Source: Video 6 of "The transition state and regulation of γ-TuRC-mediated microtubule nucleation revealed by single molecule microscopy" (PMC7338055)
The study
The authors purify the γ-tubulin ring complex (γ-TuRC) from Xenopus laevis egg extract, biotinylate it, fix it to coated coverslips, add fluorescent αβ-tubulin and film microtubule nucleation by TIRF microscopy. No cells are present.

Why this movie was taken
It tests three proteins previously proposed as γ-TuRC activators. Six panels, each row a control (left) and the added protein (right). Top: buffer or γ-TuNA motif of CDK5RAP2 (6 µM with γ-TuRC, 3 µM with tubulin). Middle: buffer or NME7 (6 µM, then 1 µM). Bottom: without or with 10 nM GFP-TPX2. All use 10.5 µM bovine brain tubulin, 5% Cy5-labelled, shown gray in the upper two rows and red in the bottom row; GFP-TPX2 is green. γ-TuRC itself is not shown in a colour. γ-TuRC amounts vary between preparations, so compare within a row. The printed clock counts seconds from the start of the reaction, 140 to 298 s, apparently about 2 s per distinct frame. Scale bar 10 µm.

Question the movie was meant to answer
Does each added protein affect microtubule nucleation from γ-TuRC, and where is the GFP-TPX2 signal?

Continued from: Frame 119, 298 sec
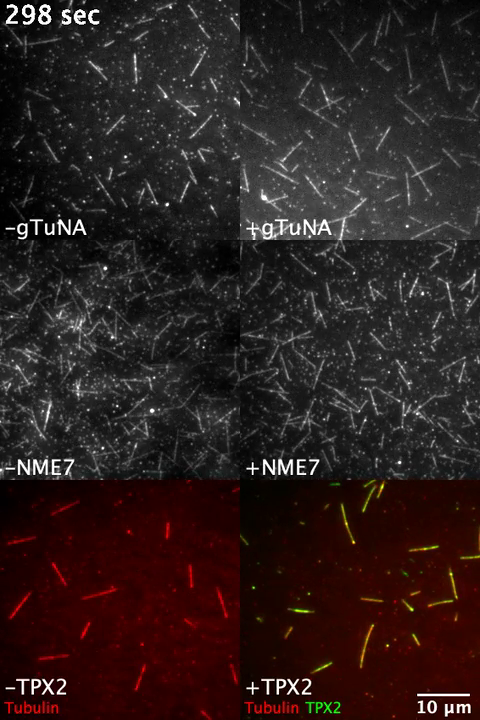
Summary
Γ-TuRC templates microtubules: αβ-tubulin assembles on the ring, crosses a kinetic barrier, then elongates at the plus end. By 140 s this barrier had been passed in all six panels, controls included. By 298 s every panel held about twice as many visible microtubules or more, and longer ones, with no sudden burst.

Thermal motion dominated short intervals. Many microtubules dipped in and out of the TIRF layer at the same sites, so one over 6 µm long lay down at 236 s from a spot already present, and several did so in −TPX2 between 256 and 276 s. These are probably tethered γ-TuRC products seen late; in this study's companion movie without γ-TuRC, 10.5 µM tubulin formed no clear filaments. Blanks at 146, 164 and 188 s were missing images.

Growth was mostly one-ended, typically 15–30 nm per second, with and without TPX2: the central −TPX2 microtubule went from about 3 to 6.8 µm and the horizontal +TPX2 one from about 3 to 5.4 µm. Some microtubules instead underwent catastrophe, shortening at roughly 0.2–0.6 µm per second.

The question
The movie answers partly. None of the three proteins strongly activates nucleation. Approximate filament counts from 140 to 298 s rise from 23 to 49 without and 25 to 54 with γ-TuNA, 28 to 80 without and 38 to 73 with NME7, and 3 to 14 without and 2 to 17 with TPX2. Small effects remain unresolved, because each condition has one field, much nucleation preceded 140 s, late lying-down and catastrophe change counts, and the −NME7 background is uneven. Other preparations and doses can differ: later work with improved proteins found about 20-fold faster nucleation with γ-TuNA (PMC9859039), and 49–390 nM TPX2 raised human γ-TuRC nucleation (PMC7280788), against 10 nM here.

Localisation is clearer: GFP-TPX2 lies along microtubule lattices from 140 to 298 s, and pivoting microtubules carry it with them. It also forms spots, most of which persist. Some mark the held end of a microtubule, but they cannot be assigned to or excluded from unlabelled γ-TuRC.

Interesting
1. Growing microtubules keep one end nearly fixed; in the central −TPX2 one the two ends moved about 4 and 0.3 µm. γ-TuRC probably caps and tethers that minus end. I am confident of one-ended growth, less so of the cap. Labelled γ-TuRC, polarity marks and a biotin-free control would test this.

2. Catastrophes occur in both γ-TuNA panels, in +NME7 and in +TPX2. The TPX2-coated one at 250–266 s shrank to a spot and regrew from the same place by 290 s, so the held site may nucleate again or a short remnant may be rescued. I am confident of the shrinkage, since one end stayed fixed and loss was gradual, and less so of renucleation. Labelled γ-TuRC and longer kymographs over TPX2 doses would test it.

3. In several TPX2-coated microtubules, including the horizontal one, TPX2 relative to tubulin is 1.5–2.5 times higher toward the held end than toward the growing end. TPX2 may bind more slowly than new lattice forms, or prefer older lattice. GFP bleaching would give the opposite trend, but others are even and channel offset could contribute, so my confidence is low to moderate. Two-channel kymographs with registered beads and varied TPX2 dose would separate these.

